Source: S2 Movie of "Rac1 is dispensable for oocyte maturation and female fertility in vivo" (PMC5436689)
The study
The authors delete the Rac1 gene specifically in growing mouse oocytes, using Cre recombinase driven by the zona pellucida 3 (Zp3) promoter, and test what this does to oocyte maturation, polarity and female fertility.

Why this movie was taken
It is the knockout half of a live-imaging pair; S1 Movie shows control Rac1 loxP/loxP oocytes without Cre. Here the oocytes come from Rac1 loxP/loxP; ZCre+ females. They were collected at the germinal vesicle stage, microinjected with Alexa 488-phalloidin (green, labels filamentous actin), cultured 1–2 h, then filmed in vitro in M16 medium on a confocal system. Chromosomes are stained with Hoechst 33342, recoloured from blue to red. Single panel: one whole oocyte near the centre, with parts of neighbours at the edges. The printed clock runs from 0 to about 14 h over 43 frames, so about 20 min apart if evenly spaced. Scale bar 20 µm.

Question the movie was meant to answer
How do actin and the chromosomes behave over time in an oocyte lacking Rac1 during maturation in culture?

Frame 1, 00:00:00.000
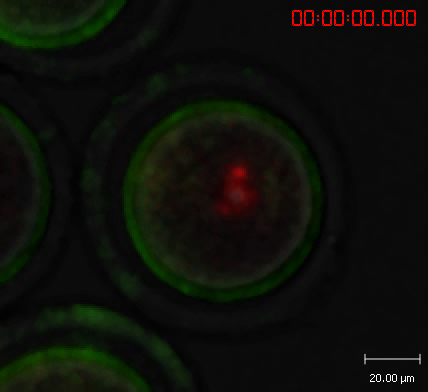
This fully grown mouse oocyte, about 70 µm across inside its zona pellucida, is set to turn a symmetric cell into a very asymmetric one. In normal meiosis I the nuclear envelope breaks down, the chromosomes assemble onto a central spindle, and a cytoplasmic actin network built by formin-2 and Spire helps carry the spindle to the cortex. Chromatin, through Ran-GTP, then induces a thickened actin cap above it, and a small polar body is pinched off there. Active Rac concentrates in that cortex, and blocking Rac acutely has disturbed spindle anchoring and polar body extrusion in earlier work. The movie asks whether an oocyte that lost the Rac1 gene during growth can still do this.

The oocyte is not yet polarised. Phalloidin marks a nearly continuous cortical F-actin shell with no clear cap, and no polar body is visible in this plane. Its Hoechst-stained chromatin lies deep inside, slightly off-centre, as several clumps around a paler core, probably a nucleolus. That suggests late germinal vesicle stage or the start of nuclear breakdown; the envelope cannot be resolved. Patchy phalloidin signal around the zona is probably remnants of follicle-cell projections. A normal-looking cortex here suggests that Rac1 is not needed to build basal cortical actin.

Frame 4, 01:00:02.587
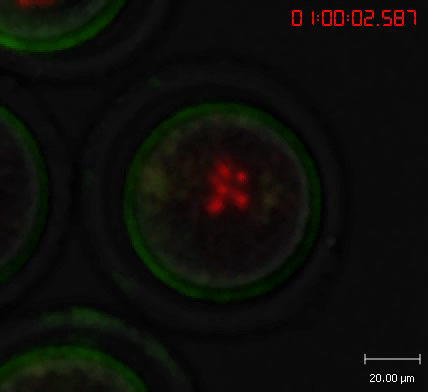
The oocyte has resumed meiosis and is in early prometaphase I, so losing Rac1 during growth has not blocked this step. The pale core, probably the nucleolus, is gone within 20 min, and the chromatin has drawn into a tight, brighter cluster. This fits nuclear envelope breakdown at about the start of the movie, as the first note suspected, with CDK1 driving nucleolar disassembly and condensation.

By 40 min the cluster loosens, and by 1 h it is five or six distinct clumps across roughly 15–20 µm. Each clump is probably one or more bivalents. In mouse oocytes, microtubules growing from many acentriolar organising centres push chromosomes outward as a ball-like spindle forms. That probably happens here, though microtubules are unlabelled and some clumps could simply have entered the focal plane.

The chromosomes remain deep inside, and the cortical F-actin shell has no cap. That is expected this early, so it says nothing yet about Rac1 in polarity.

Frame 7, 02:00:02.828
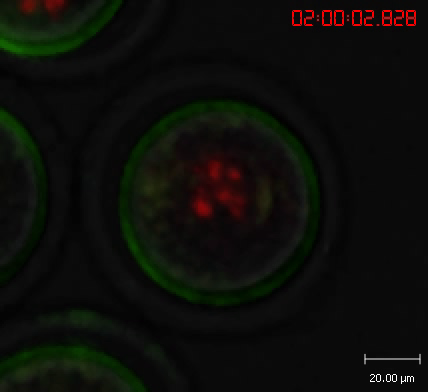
The oocyte is still in prometaphase I, and its bivalents are being spread rather than aligned. The chromosome group widens modestly, from about 15 to 19 µm, mainly because one clump moves outward by 1 h 40 min. Otherwise the clumps largely keep their arrangement, which persists too consistently to be just focal drift. This fits the proposed ball-like spindle holding bivalents near its surface while microtubule attachments are tested. A mouse oocyte normally needs several hours to form a metaphase I plate, so the lack of one here is not a delay.

A faint cytoplasmic patch beside the chromosomes becomes a curved band. It appears in both fluorescence channels, so it is probably autofluorescent or dye-binding organelles, perhaps mitochondria gathering around the spindle, rather than F-actin.

The chromosomes stay within a few micrometres of the oocyte centre, and phalloidin shows no cap. The spindle has therefore not visibly begun migrating, and Rac1's role in polarity remains untested.

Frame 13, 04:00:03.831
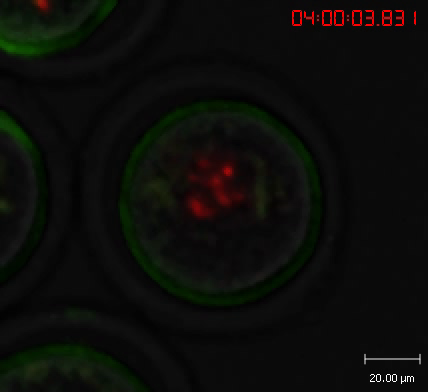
The oocyte remains in prometaphase I, with its bivalents still being jostled rather than gathered onto a plate. Over two hours the Hoechst-stained clumps shift relative to one another and by 4 h some form short linked groups, but the set still spans about 20 µm. This fits repeated making and correcting of microtubule attachments, and it is still within the normal hours-long prometaphase.

The organelle-like band beside the chromosomes lengthens to roughly 21 µm and straightens, while the dark gap between it and the chromosomes stays at about 3–5 µm. Organelles are known to layer around the meiosis I spindle, ER-like vesicles first and mitochondria outside them (PMC6959240). The band probably marks such a layer, and the gap the edge of the unlabelled spindle. The steady gap gives no sign that a growing spindle is pushing the band away.

The chromosomes stay 5–6 µm from the oocyte centre, so no clear migration has begun. Phalloidin still marks an uncapped cortex; its slight overall dimming could be bleaching, since the neighbouring oocytes' rims mostly dim too. In the neighbour above, only the tip of the chromatin stays in view, so its stage cannot be read.

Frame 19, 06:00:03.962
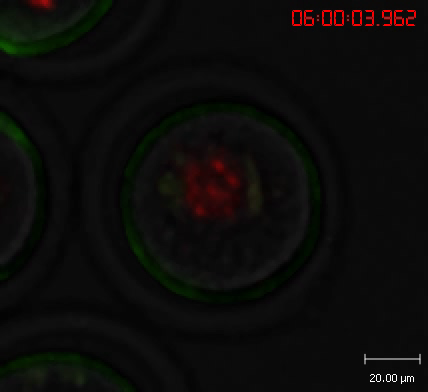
The oocyte now seems to be organising its bivalents on the spindle, moving from a loose prometaphase scatter toward a congressed set. From about 5 h, the few large, unequal Hoechst clumps give way to many smaller ones filling a rounder group, still about 20 µm across. By 6 h roughly ten clumps share one focal plane, which suits a forming metaphase I plate seen face-on. A ball-like spindle cut through its middle remains possible.

The organelle-like patches draw closer on both sides: one compacts against the chromosomes, and the band opposite comes nearer, narrowing its gap to roughly 2–3 µm. This fits organelles packing tightly around a spindle.

The chromosomes stay about 6–6.5 µm from the oocyte centre, with no actin cap: the cortex nearest them is no brighter than the rest. In normal oocytes, migration often comes later. If the spindle points along the viewing axis, movement toward the cortex would be hard to see. The cortical phalloidin signal keeps dimming, probably from bleaching or focus, as Hoechst fades too.

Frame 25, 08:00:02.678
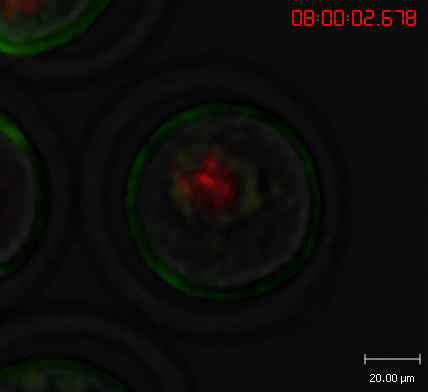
The oocyte draws its bivalents into a more compact group, which fits continued congression toward a metaphase I plate. The Hoechst-stained set goes from about 20 µm of separate clumps to a main mass of roughly 13 by 18 µm. By 6 h 40 min the clumps look like oblique streaks, then they merge, and by 8 h the brightest chromatin is a short oblique bar. The plate, earlier seen roughly face-on, may be tilting as its spindle turns, though a shift in focal plane could look similar. No two separating sets are visible, so there is no evidence of anaphase.

The organelle-like material spreads into an arc along one side while the opposite band blurs, which supports organelles packing around a spindle. A small two-channel patch there could be organelles or an unaligned bivalent.

The chromosomes begin to leave the centre, from 6.5 µm off-centre at 7 h to about 8.6 µm at 8 h, a slow drift in one direction that may be the start of spindle migration. By 8 h the cortex nearest them carries about a third more phalloidin signal than the rest of the rim, having been no brighter at 6 h. This is too weak to call a cap, but it is where chromatin-derived Ran-GTP would be expected to build one. The rest of the rim hardly recovers from its earlier dimming.

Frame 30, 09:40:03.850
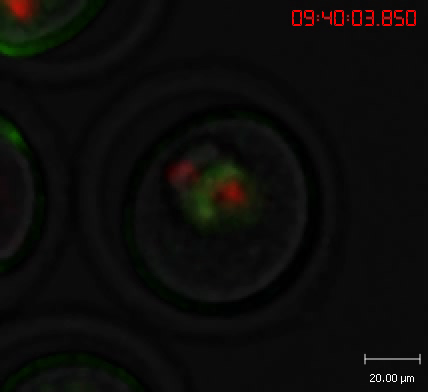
The oocyte first polarises its cortex and then very probably enters anaphase I. From 8 h to 9 h phalloidin builds up in an arc of cortex about 25–30 µm long on the side nearest the chromosomes, until that sector is nearly twice as bright as the rest of the rim. The other cortex and the neighbours' rims stay steady, so focus or bleaching is an unlikely cause. This is probably an actin cap. In normal oocytes one forms as the spindle nears the cortex, 7–8 h after nuclear envelope breakdown, with Cdc42 and N-WASP acting there (PMC3690527), so a cap need not rely on Rac1. Meanwhile the chromosomes drift from about 8.6 to 10 µm off-centre, and organelle-like material closes around them.

Between 9 h 20 min and 9 h 40 min the single chromatin group becomes two Hoechst masses some 19 µm apart. Such an abrupt split suggests APC/C-driven separase activation, letting homologous chromosomes part. Losing Rac1 has not blocked this step here. The outer mass lies well inside the oocyte's outline, beside a pale patch, so a polar body may be forming above or below the cell body, with some spindle migration hidden in depth.

From 9 h 20 min the rim dims all round while phalloidin-channel signal brightens near the chromosomes. Neighbours' rims stay visible, so the oocyte probably shifted in depth, taking the cap out of view. Glancing cortex or gathered organelles could explain the inner glow.

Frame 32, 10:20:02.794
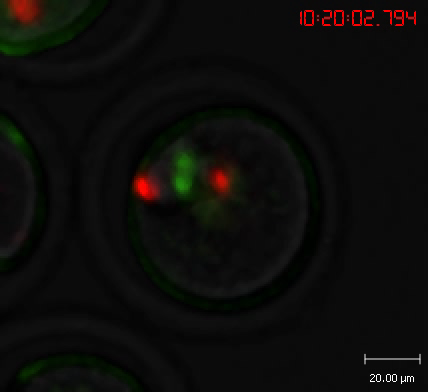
The oocyte has gone through late anaphase and begun cytokinesis. Its two chromosome sets move from about 19 to 29 µm apart by 10 h, then hold near 27 µm, so most of the visible separation is over within 20 min. Spindle elongation probably drives it, helped by tilt into the focal plane.

Phalloidin signal between the sets condenses from a diffuse patch into two spots about 8 µm apart, across the segregation axis and roughly midway. They are probably a contractile actin ring cut in cross-section, built by RhoA, formins and myosin II at the spindle midzone. This makes the glancing-cortex idea in the last note less likely: the earlier glow was probably organelles mixed with assembling ring actin.

The outer set now sits at the oocyte's edge, in a pale region probably becoming the first polar body. Rac1 loss has therefore not stopped ring assembly, although no thick cap is resolved and closure remains unseen.

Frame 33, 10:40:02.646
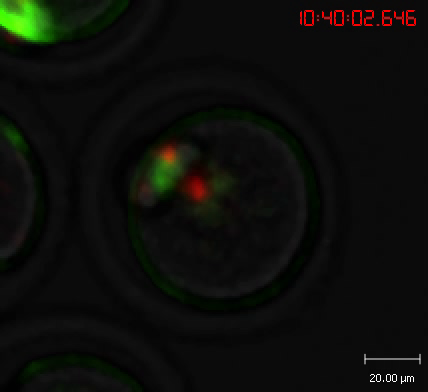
The oocyte is probably closing off its first polar body, with the ring and chromosomes shifting and turning together. Phalloidin's two spots have become one elongated patch, which fits the contractile ring narrowing, although a tilted ring would look similar. The patch lies about 7 µm nearer the oocyte's edge, with pale lobes at both ends and a dark gap toward the inner chromosomes, suggesting a polar body boundary. No closed membrane is resolved.

The inner set moves about 9 µm in the same direction as the actin and keeps about 13 µm from it, so ring and retained chromosomes probably travel as one apparatus. Much of this is sideways: the set is only about 2 µm farther from the oocyte centre, at about 12 µm, and not yet close to the cortex. In normal oocytes the spindle makes a second, faster move after anaphase onset, which pushes out the membrane (PMC7341875); this may be part of it.

The outer chromatin now appears as a smaller bright body at one end of the actin patch, about 16 µm from the inner set instead of 27 µm, plus a fainter one in the lobe at the other end. The ring no longer lies between the bright sets in this view, so the polar body has probably rolled or tilted; chromosome sets rejoining seems less likely.

In the neighbour above, phalloidin brightens sharply over its chromatin, perhaps cap or ring actin, suggesting strong actin assembly can occur without Rac1.

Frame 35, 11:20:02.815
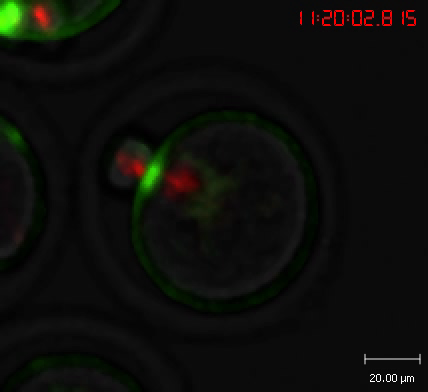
The oocyte has extruded its first polar body, so this Rac1-deleted cell has completed a strongly asymmetric division. By 11 h a small cell protrudes beyond the oocyte's outline, and by 11 h 20 min it is about 15–17 µm across, only a percent or two of the oocyte's volume. At 11 h its chromatin is still spread out, with two faint pieces in the polar body and the brightest piece overlapping the actin at its neck; by 11 h 20 min this lies on the polar body's side as one elongated group. The two chromosome sets again lie on opposite sides of the actin, which supports rolling or tilting in the last note and argues against rejoining.

The retained chromosomes now approach the cortex, from about 12 to 19 µm off-centre in 40 min. Phalloidin sharpens into a lens about 11–14 µm long, continuous with the oocyte cortex. It is probably contracted ring actin, perhaps merging with a cap induced by the retained chromosomes about 11 µm beneath. Final severing cannot be resolved.

Those chromosomes form a short bar, then look broader, perhaps as a metaphase II spindle assembles or turns. Rac1 appears dispensable here, though leftover protein, other Rac proteins or Cdc42 could contribute.

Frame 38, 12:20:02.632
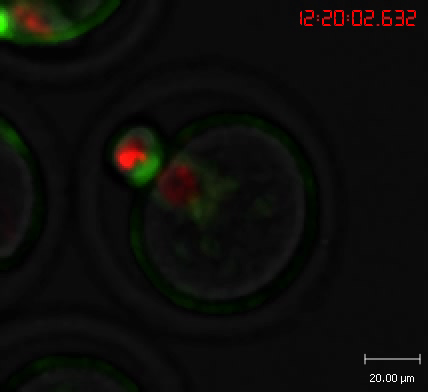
The oocyte and its first polar body now look like two separate cells. The bright phalloidin lens vanishes from this plane by 11 h 40 min, and from 12 h an actin crescent, by now about 12 µm long, lies inside the polar body's base with a dark cleft between it and the oocyte. Probably leftover ring actin went with the polar body, perhaps with new assembly there, although rolling in depth could also change which actin is in view. This weakens my last note's suggestion that the lens was partly an oocyte cap: no thick cap is visible over the retained chromosomes.

Those chromosomes stay beneath the cortex, about 19 µm off-centre, and open into a dim ring about 13 µm across. This fits a forming metaphase II plate seen face-on; chromatin decondensing into a nucleus is less likely but not excluded. The polar body's chromatin instead gathers into a rounder, very bright body that widens from about 6 to 10 µm in this plane. Its separate pieces are probably coming together and into focus; this is not compaction, and whether degeneration has begun cannot be told.

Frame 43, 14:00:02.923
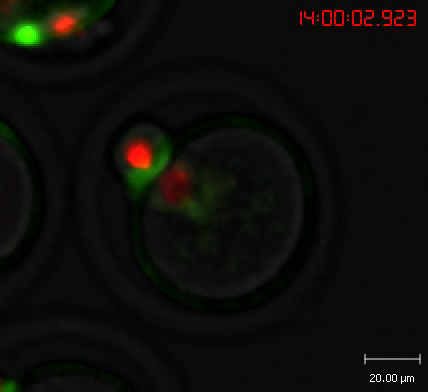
The oocyte now appears to be holding in metaphase II, the normal stopping point before fertilisation. Its retained chromosomes stay under the cortex beside the polar body for 100 min without separating into two sets. Their ring narrows slightly, to about 12 µm across, but keeps a paler centre, probably as a roughly face-on plate tilts. In normal eggs, Emi2 holds this arrest by blocking APC/C. Decondensation into a nucleus looks less likely, since no smooth, expanding nucleus forms.

The polar body's actin spreads along its base from a crescent of about 12 µm to a band of about 18 µm, tapering at one end toward the oocyte cortex. Leftover ring actin is probably relaxing into polar body cortex as it settles against the oocyte, though rolling could contribute. The control oocyte's polar body ends with a similar basal actin band, so this is not peculiar to Rac1 loss. Its chromatin rounds into one compact mass.

No thick cap appears over the oocyte's chromosomes: the rim beside the polar body is no brighter than elsewhere. A Rac1-dependent cap defect is possible, but actin at the polar body contact could hide a cap, this plane could miss one, injected phalloidin may mark older filaments best, and the control shows no obvious thick cap at this stage either. This oocyte has nevertheless reached a polarised, egg-like state.

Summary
A mouse oocyte divides asymmetrically by placing its meiotic spindle near the cortex, where actin can pinch off a small polar body. This Rac1-deleted oocyte begins as a symmetric cell with a nearly continuous phalloidin-labelled cortex. Its probable nucleolus disappears within 20 min, consistent with nuclear envelope breakdown. Until about 5 h the bivalents stay scattered near the centre, then they gather into a compact group by 8 h, as expected for prometaphase leading to a metaphase I plate. From 7 h to 9 h 20 min the group drifts from 6.5 to 10 µm off-centre, and by 9 h the cortex nearest it carries nearly twice the phalloidin signal of the rest, probably an actin cap. Homologous chromosomes separate between 9 h 20 min and 9 h 40 min. Two actin spots between the sets at 10 h 20 min, probably a contractile ring in section, merge into a patch by 10 h 40 min. A polar body about 15–17 µm across protrudes by 11–11 h 20 min, as the retained chromosomes approach the cortex. They stay beneath it as one group to the end, consistent with metaphase II arrest. Spindle and membranes are unlabelled, so these stages are inferred mainly from chromatin.

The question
The movie answers partly. It shows that this oocyte resumed meiosis, enriched cortical actin beside its chromosomes before anaphase (8–9 h), separated its chromosomes and extruded a small polar body (9 h 40 min to 11 h 20 min), with strong actin between the sets. The control movie shows the same sequence: local cortical actin rise, separation at about 8 h 40 min, bright actin between the sets and a polar body with a basal actin band. The control separates roughly an hour earlier by the clock, but its nucleolus is already gone at the start, so this is not evidence of delay. Rac1 therefore appears dispensable for asymmetric division here, provided deletion was complete and leftover protein was gone; other Rac proteins or Cdc42 may compensate. Cdc42 is active in the same cortex, yet first polar body emission could occur without a working Cdc42/N-WASP pathway too (PMC3690527), so these GTPases may back each other up. Metaphase II arrest (12–14 h) is likely but not proven. A cap over the retained chromosomes was not seen, but one plane cannot exclude it. Migration in depth is unresolved. One oocyte per genotype cannot reveal subtle delays, chromosome errors or reduced fertility.

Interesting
1. The oocyte seems to keep its spindle-associated organelles. Patchy material surrounds the chromosomes, stays mostly with the inner set at 9 h 40 min and 10 h 40 min, and trails from it at 14 h. ER-like vesicles and mitochondria do layer around this spindle (PMC6959240), and keeping them could conserve mitochondria for the egg. Moderately sure of the pattern, unsure of identity; test with mitochondrial and ER dyes, against controls.

2. Movement toward the cortex may come in two phases. The chromosomes drift slowly off-centre before anaphase, while cortical actin builds up beside them; the retained set then goes from about 12 to 19 µm off-centre between 10 h 40 min and 11 h 20 min. A second migration phase after anaphase onset is known in normal oocytes (PMC7341875). Just before anaphase the control's chromosomes lay farther off-centre in view, about 16 against 10 µm, but hidden depth could explain that. Low to moderate confidence; test with z-stacks and labelled tubulin in both genotypes.

3. The polar body ends with a rounded, bright chromatin mass and a basal actin band, while the egg's chromosomes look dimmer. Leftover ring actin could explain the band, which the control shares. The brightness difference is clear, its cause uncertain because focus contributes, and early degeneration is only a guess; test with caspase or annexin V reporters and z-stacks with a live F-actin probe.

